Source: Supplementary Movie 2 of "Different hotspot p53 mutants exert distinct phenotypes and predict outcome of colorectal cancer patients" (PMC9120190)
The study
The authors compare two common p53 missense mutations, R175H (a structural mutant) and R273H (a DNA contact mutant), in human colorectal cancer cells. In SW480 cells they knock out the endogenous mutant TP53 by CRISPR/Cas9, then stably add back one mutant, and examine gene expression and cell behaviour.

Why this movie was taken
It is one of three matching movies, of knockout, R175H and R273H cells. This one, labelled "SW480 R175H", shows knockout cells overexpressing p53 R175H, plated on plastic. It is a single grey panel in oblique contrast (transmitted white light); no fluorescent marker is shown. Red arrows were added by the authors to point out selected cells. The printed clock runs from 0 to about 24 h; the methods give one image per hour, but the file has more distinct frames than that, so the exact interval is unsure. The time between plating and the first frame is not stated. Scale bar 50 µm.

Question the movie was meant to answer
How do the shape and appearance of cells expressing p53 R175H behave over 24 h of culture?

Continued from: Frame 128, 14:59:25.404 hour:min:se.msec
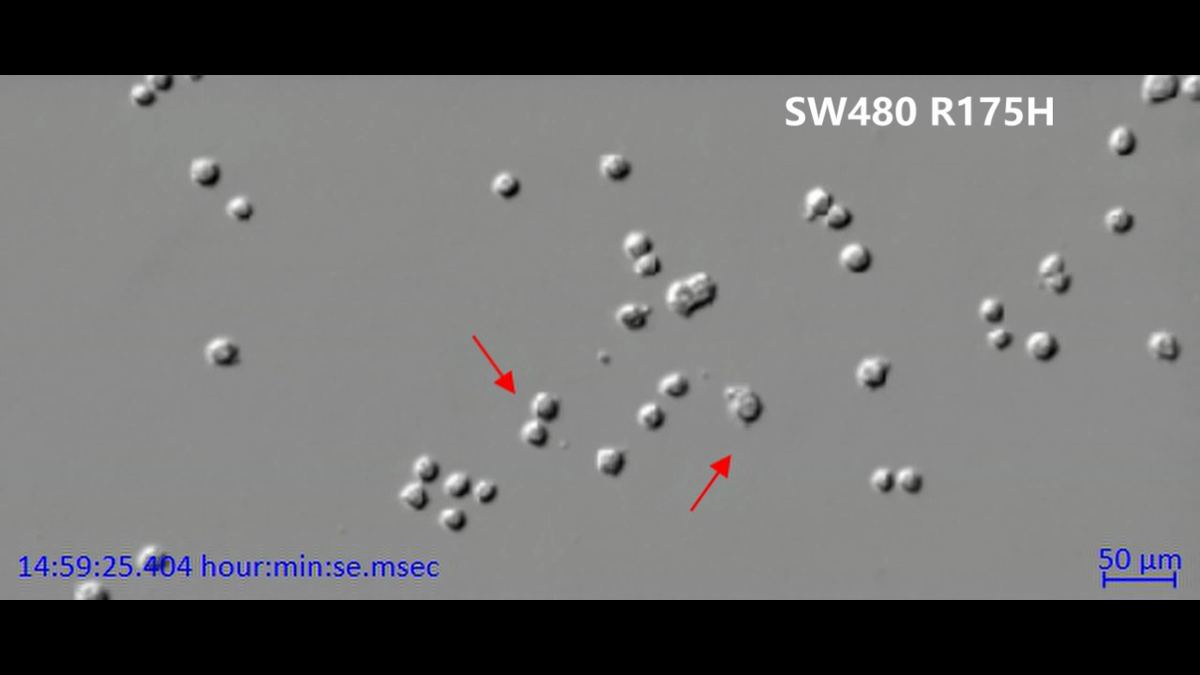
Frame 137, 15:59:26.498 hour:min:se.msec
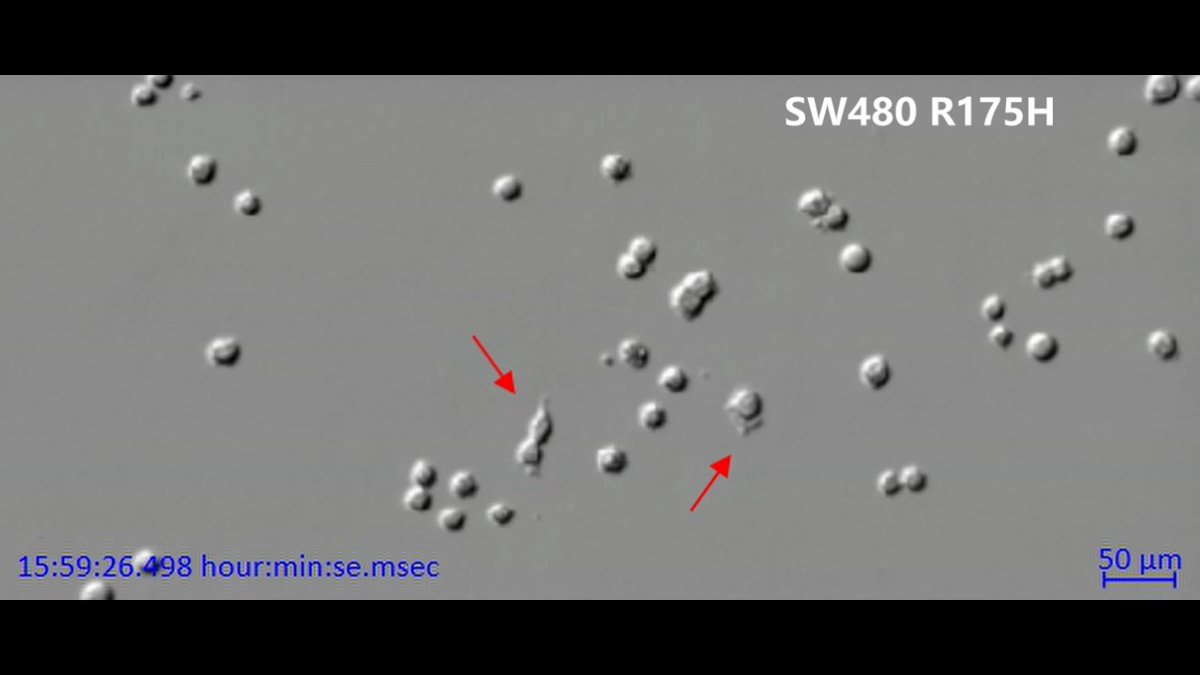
The two upper-arrow cells re-spread within an hour of rounding, while most of their neighbours are still spheres after 16 h. The upper partner becomes a spindle with a tapering process pointing away from the other, and the lower one pushes out a small ragged fringe at the opposite end. Together they span about 55 µm along the former spindle's axis. In other adherent cells, rounding leaves retraction fibres reaching back toward the old footprint (PMC10165398), so residual fibres or matrix from the earlier spreading probably guide these cells back along the same line. This works whether they are newly divided sisters or two cells that merely came apart, so it does not decide between them. The partners remain in contact, but a midbody cannot be resolved.

The lower-arrow cell withdraws its bumpy lobe and makes a ragged fringe on the opposite side, so it still probes without settling on an axis. The unmarked cell to its right smooths out, losing its short points. Elsewhere, two pairs turn while staying joined, and the round cell beside the central pair shifts about 25 µm, consistent with weak attachment.

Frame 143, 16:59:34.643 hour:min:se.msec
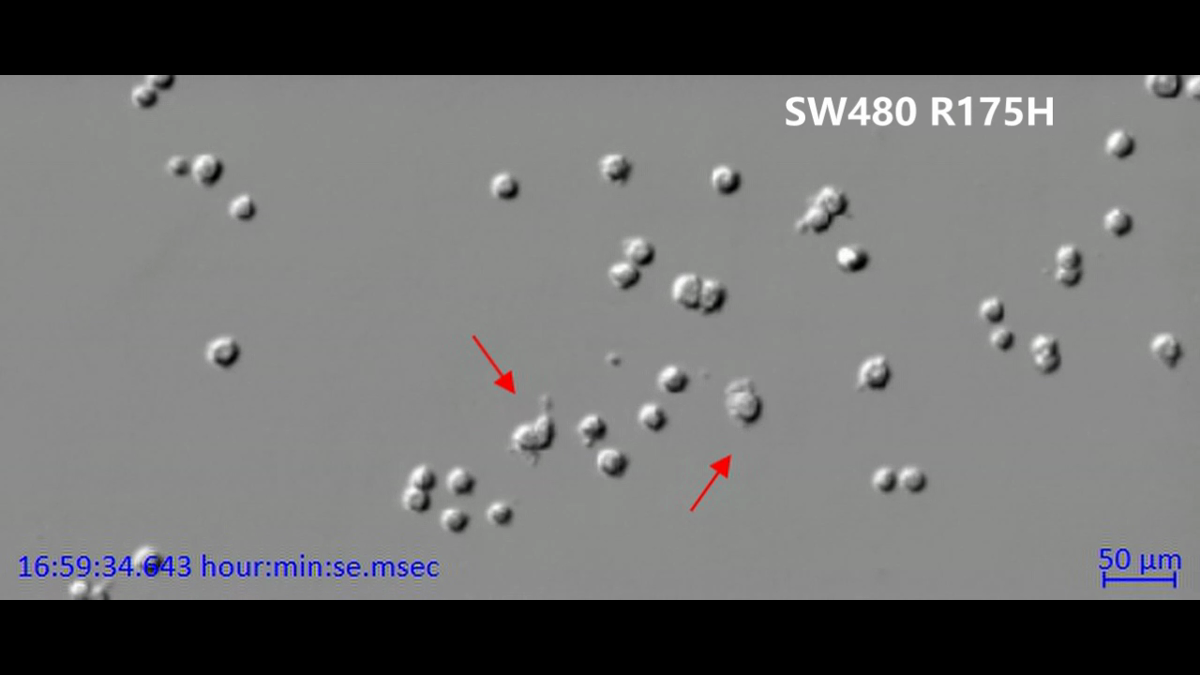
The two upper-arrow cells lose most of their rapid re-spreading, so residual adhesions, if present, did not hold them flat. Their end-to-end spindle collapses into a compact, side-by-side doublet about 30 µm across, with ragged edges and a faint process left where the upper partner had extended. Actomyosin contraction probably outpulled the adhesions; that remnant could be a retraction fibre. The lower-arrow cell moves its fringe to the opposite side again, still probing without a stable front.

At the right, a sphere is replaced in place by two smaller touching cells, probably another division. Its neighbouring pair rotates while staying joined. The central pair also turns, and its partners now meet along a straight border, suggesting closer contact or a change of viewing angle. A round cell nearby vanishes and a similar one appears about 60 µm away, beside the upper-arrow doublet; if it is the same cell, drift while weakly attached is likely.

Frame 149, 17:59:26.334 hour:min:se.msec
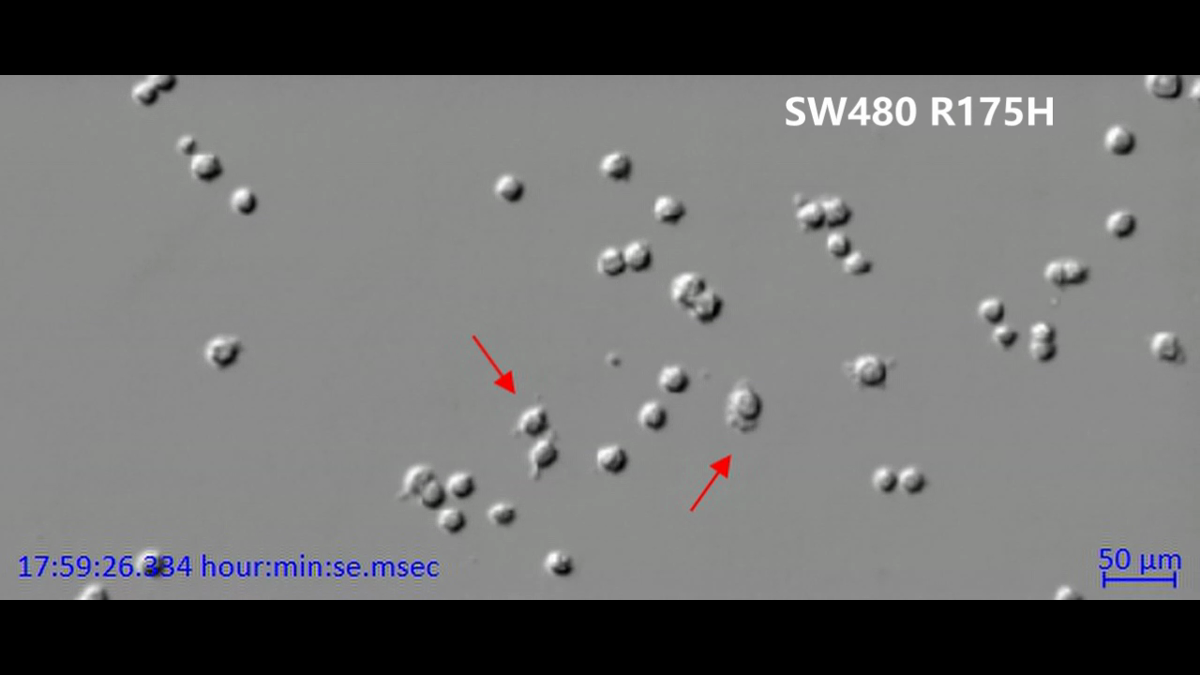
The two upper-arrow cells loosen their contact while keeping only partial grip on the plastic: the compact doublet becomes two rounded bodies about 20–25 µm apart, each with short, ragged processes and the lower one with a tapering tail. Contractility probably still pulls the cell bodies up while a few adhesions hold the tips. The blebbed round cell beside them vanishes, and a sphere appears about 90 µm away, below; drift would explain this, although an exchange of partners cannot be excluded.

The bright, high-relief sphere in the upper right is replaced in place by two smaller cells, probably another division. New protrusion is modest: the unmarked cell right of the lower arrow regains short points, now on opposite sides, and one lower-left cell pushes out a ragged fringe. The lower-arrow cell flips its fringe again, so its front remains unstable. Several pairs, including the central one, turn without parting, so most cells still grip weakly after 18 h.

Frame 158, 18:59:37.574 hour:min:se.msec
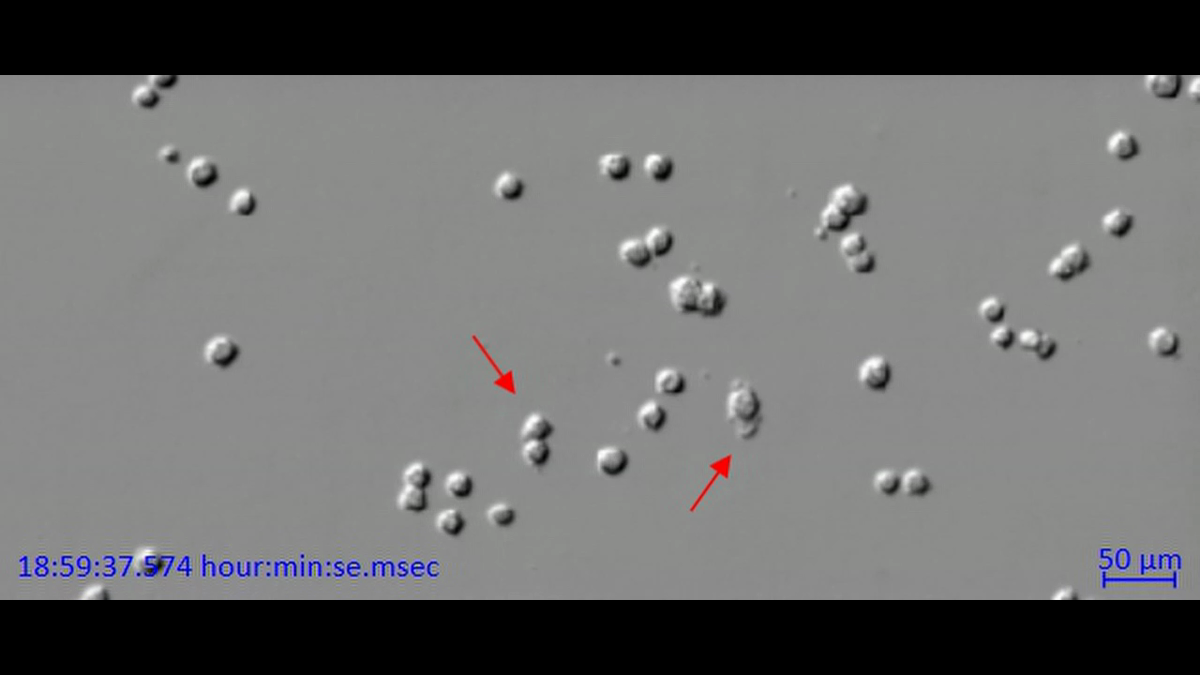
Contractility regains the upper hand across the field, so the modest protrusion seen at 18 h proves transient. The two upper-arrow cells withdraw their processes and tail, round up and come back into contact, their centres now about 18 µm apart; residual adhesions or a persisting link may have drawn them together. The ragged lower-left cell loses its fringe, leaving two small touching spheres, and the unmarked cell right of the lower arrow retracts its points into a smooth, high-relief sphere. Weak adhesions yielding to cortical actomyosin would explain all three; the last could instead be mitotic rounding. Only the lower-arrow cell keeps clear fringes, now at opposite ends.

Weak attachment also shows in several pairs that turn while staying joined, including the blebbed pair at upper right, and in a round cell in the upper field that moves about 30 µm. The sphere that appeared below at 18 h is gone, probably carried off. I see no clear new division.

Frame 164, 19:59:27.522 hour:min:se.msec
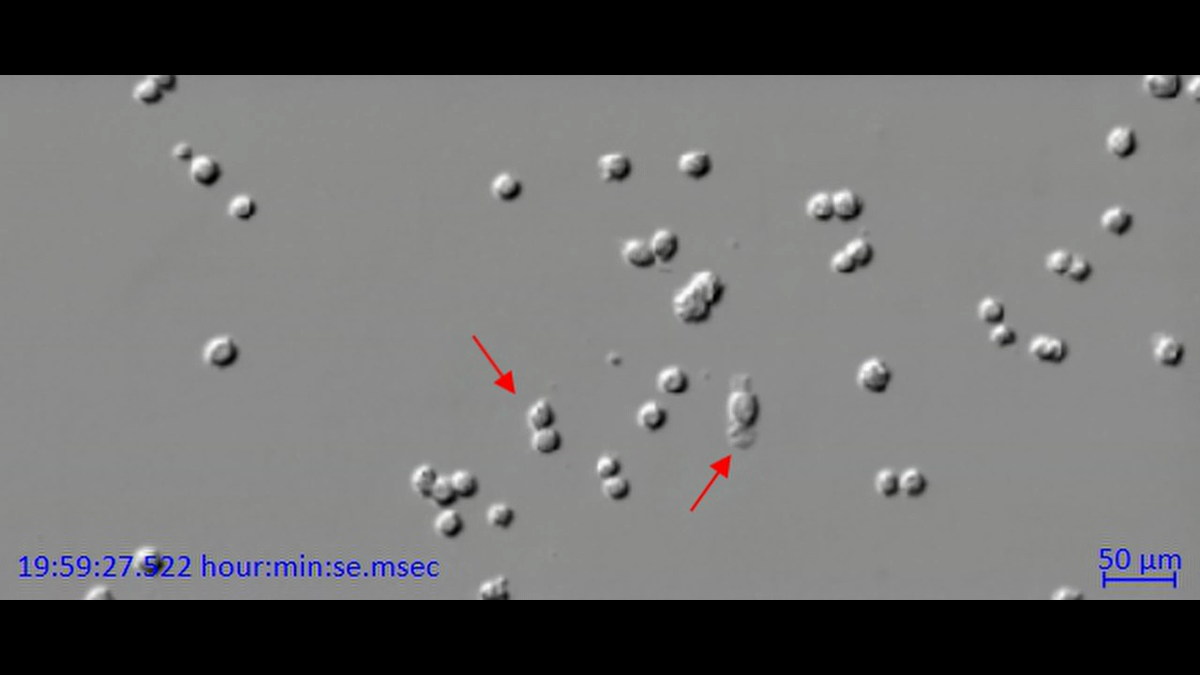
The lower-arrow cell finally builds on an axis instead of abandoning it. The fringes it had at opposite ends at 19 h have grown into flat lobes, taking it from about 44 to 52 µm long while its body becomes a smoother, narrower oval. Actin-driven extension at both ends, held by adhesions that now last at least an hour, would explain this, though its earlier reversals argue against calling it stable.

Its neighbours still grip poorly. The sphere between the two marked sites is replaced in place by two smaller touching cells, probably another division. The unmarked cell to the right of the lower arrow remains a single, slightly bumpy sphere, so mitosis is still unproven there. In the lower-left group, one cell shifts to bridge two others, forming a touching trio, and a lumpy doublet appears at the lower margin of the field. An upper-field pair widens its separation from about 30 to 55 µm. The central and upper-right pairs turn while joined, and the latter loses its small blebs. The two upper-arrow cells stay rounded and touching.

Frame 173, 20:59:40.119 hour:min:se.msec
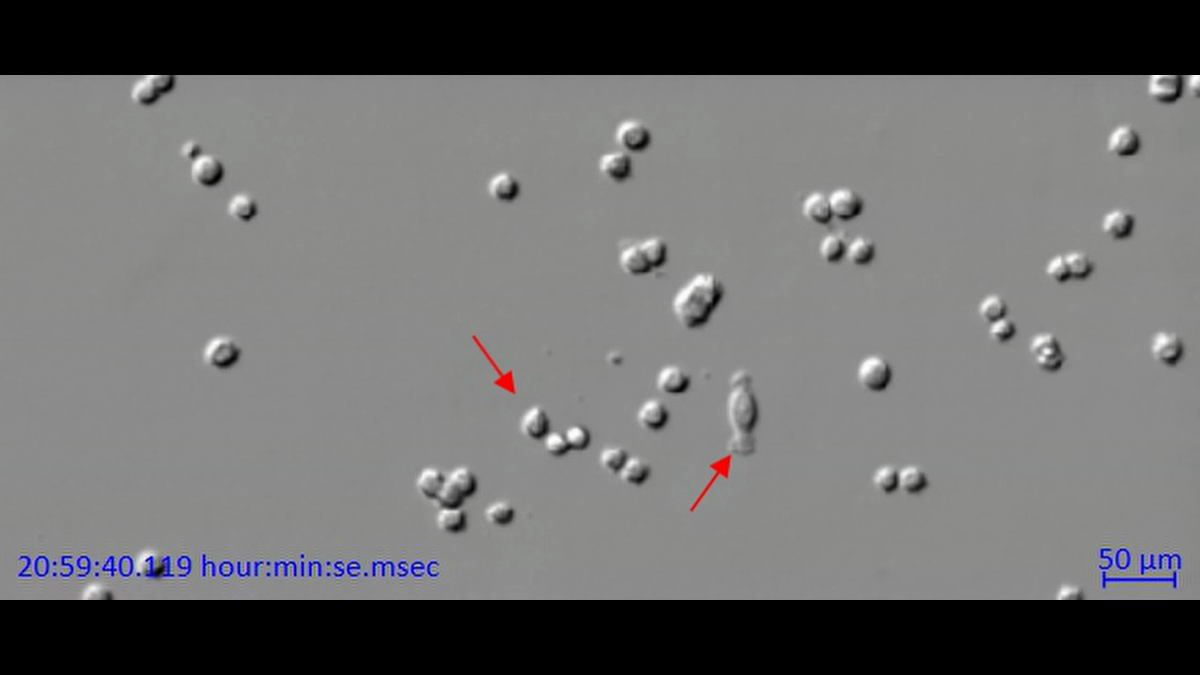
The lower-arrow cell consolidates its axis for another hour: it lengthens from about 52 to 60 µm while its body narrows into a spindle between two flat end lobes. Adhesions at both ends probably now hold against contractility, giving a bipolar form like the upper-arrow spindle that lasted until 13 h.

At the upper arrow, the lower cell is replaced by two smaller touching cells of about 16 µm, whose combined volume roughly matches it and whose high relief is typical of freshly divided pairs here, so division is likely; a partner drifting in is possible. A second division only six hours after the first would be unusually quick, which further supports reading the 15 h event as two neighbouring cells rounding up and separating.

Other contacts remain provisional. A sphere in the upper field shifts about 50 µm to touch its former neighbour, an upper-right pair loosens, and several pairs turn. The central pair compacts, its border becoming less distinct. The unmarked cell smooths but stays undivided after two hours round, so mitosis there remains unproven.

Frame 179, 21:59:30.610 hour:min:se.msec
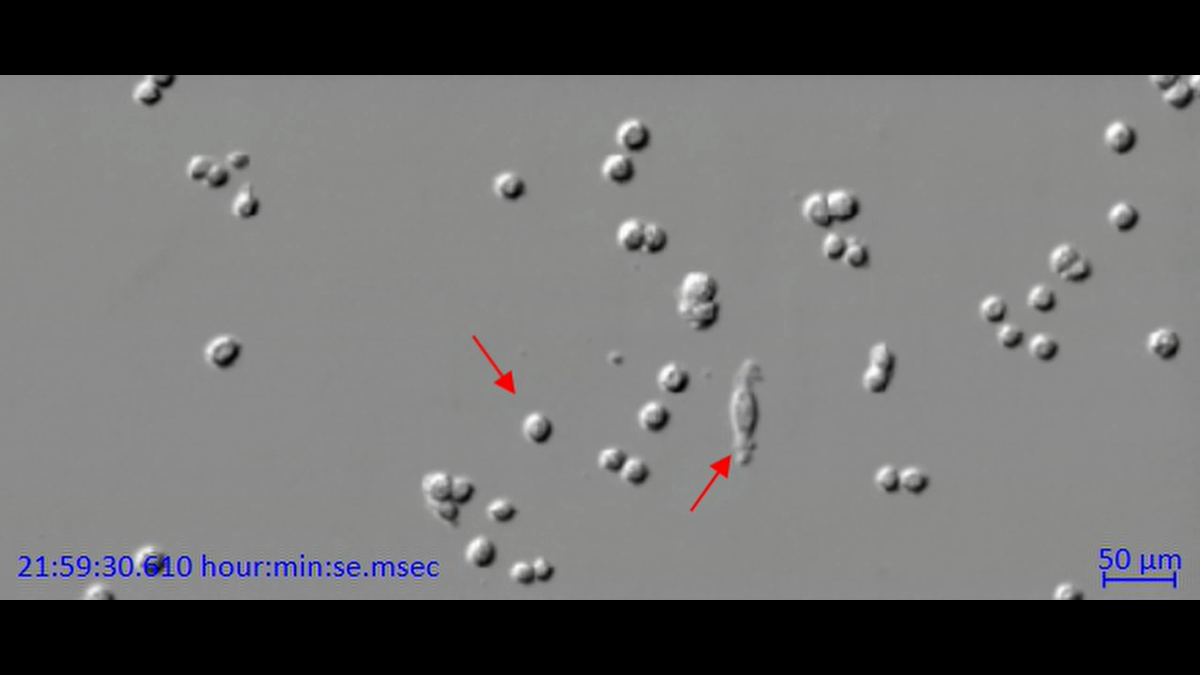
The cell right of the lower arrow has probably divided: after about three hours as a smooth sphere it is replaced in place by two touching, slightly elongated cells, so mitotic rounding now looks likelier than simple retraction. In the upper left, another sphere gives way to two smaller touching cells, probably also by division.

The lower-arrow cell keeps extending its spindle, from about 60 to 74 µm, while its end lobes narrow into ragged processes. Its axis has now grown for three hours, suggesting that adhesions near the tips keep resisting contractility.

At the upper arrow, the small doublet disappears and the remaining cell rounds into a lone sphere; a similar doublet lies about 90 µm away, below. If it is the same pair, its partners hold each other better than the plastic and probably drifted together. Because loose doublets do drift here, the pair could also have arrived that way at 21 h, but that would leave the loss of the lower upper-arrow cell unexplained, so division remains the simpler reading.

Elsewhere a touching pair on the right parts to about 35 µm. The lower-left trio compacts and gains a ragged fringe, while a neighbouring round cell appears to move about 30 µm away.

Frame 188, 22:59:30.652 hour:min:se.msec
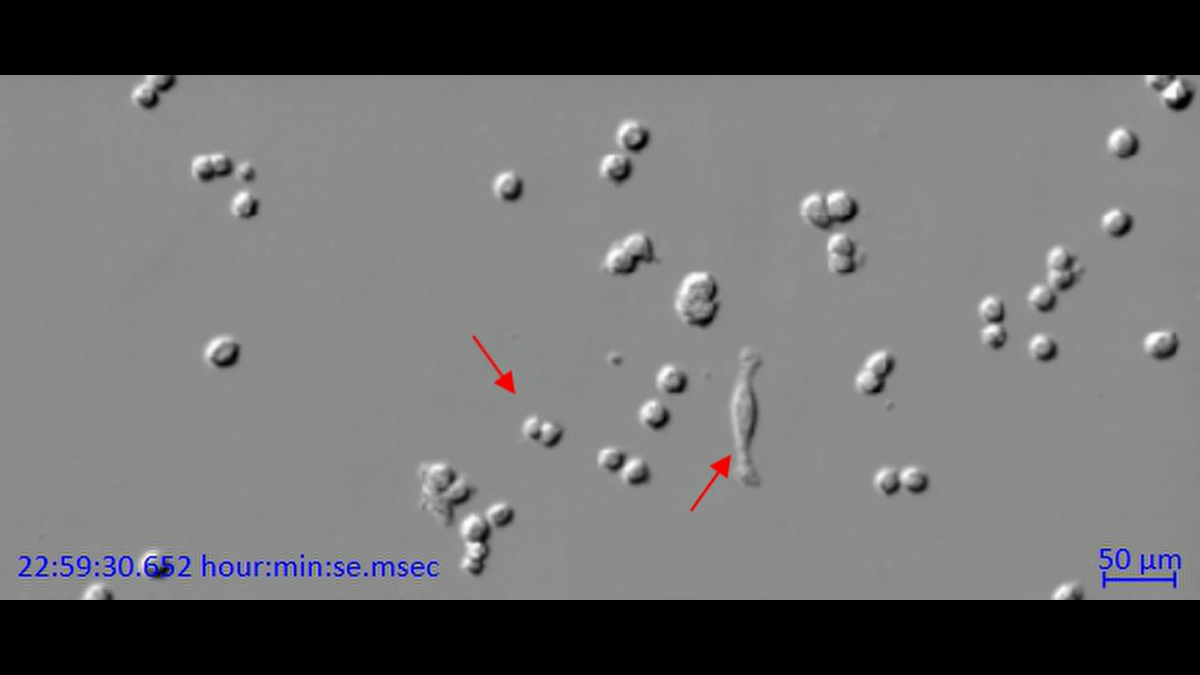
The lower-arrow cell makes its largest gain yet, lengthening from about 74 to 93 µm, while its body thins and its ragged tips broaden into small fans. These are probably lamellae pulling in opposite directions from adhesions that now hold. It exceeds the roughly 65 µm the upper-arrow spindle reached before rounding.

The lone sphere at the upper arrow is replaced in place by two touching smaller cells, probably a division. Both upper-arrow cells have therefore probably divided, within about two hours of each other. Two cycles of only six and eight hours after a division at 15 h would be implausibly short, so the spindle most likely contained two cells all along. If the doublet at 0 h was a pair of recent sisters, their near-synchronous divisions would imply a cycle of roughly a day.

Ragged edges also appear on several clusters: the lower-left trio's fringe grows, and three pairs, two on the right and one above the central pair, gain short points. This could be renewed protrusion or blebbing. Grip remains poor elsewhere: a small lower-left doublet shifts about 40 µm to join a neighbouring sphere, and the pair right of the lower arrow turns while joined.

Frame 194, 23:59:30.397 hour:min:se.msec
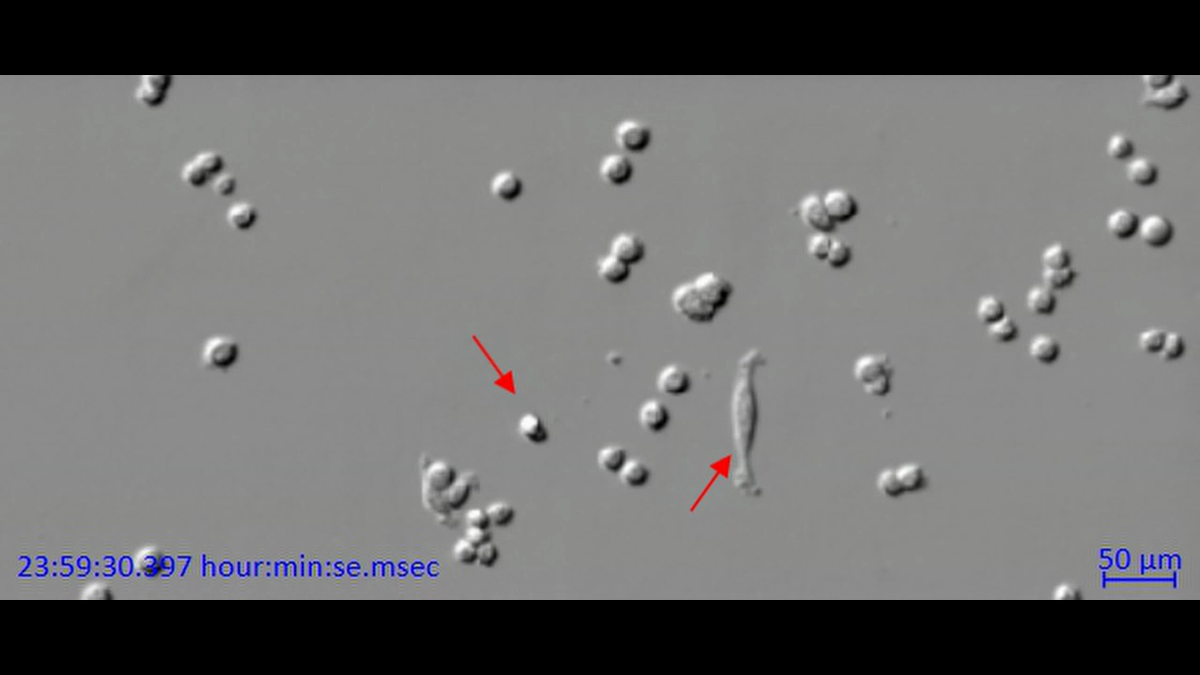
Most of this R175H population ends the day rounded and weakly attached while still cycling. The lower-arrow cell is the exception: its spindle holds near 95–100 µm, with one tip narrowing to a hook and the other breaking into small points. Its extension has slowed, probably as protrusion and contractility approach balance.

The lower-left trio also gains ground, its fringe broadening into a flatter sheet around the cell bodies, which favours protrusion over blebbing. By contrast, the pair above the central pair smooths again, while the one right of the lower arrow becomes compact and ragged.

A far-right sphere and one below the trio each give way to two smaller cells, probably by division. Two upper-right spheres gain partners about 25 µm away, but division and drifting arrivals are both possible.

The upper-arrow doublet becomes one compact, high-relief body: overlap after turning, loss of a partner or shrinkage before death could explain this. The matching knockout field also ends with most cells round, so the rounding cannot be credited to R175H; these cells simply fail to gain the wider spreading seen in the R273H movie.

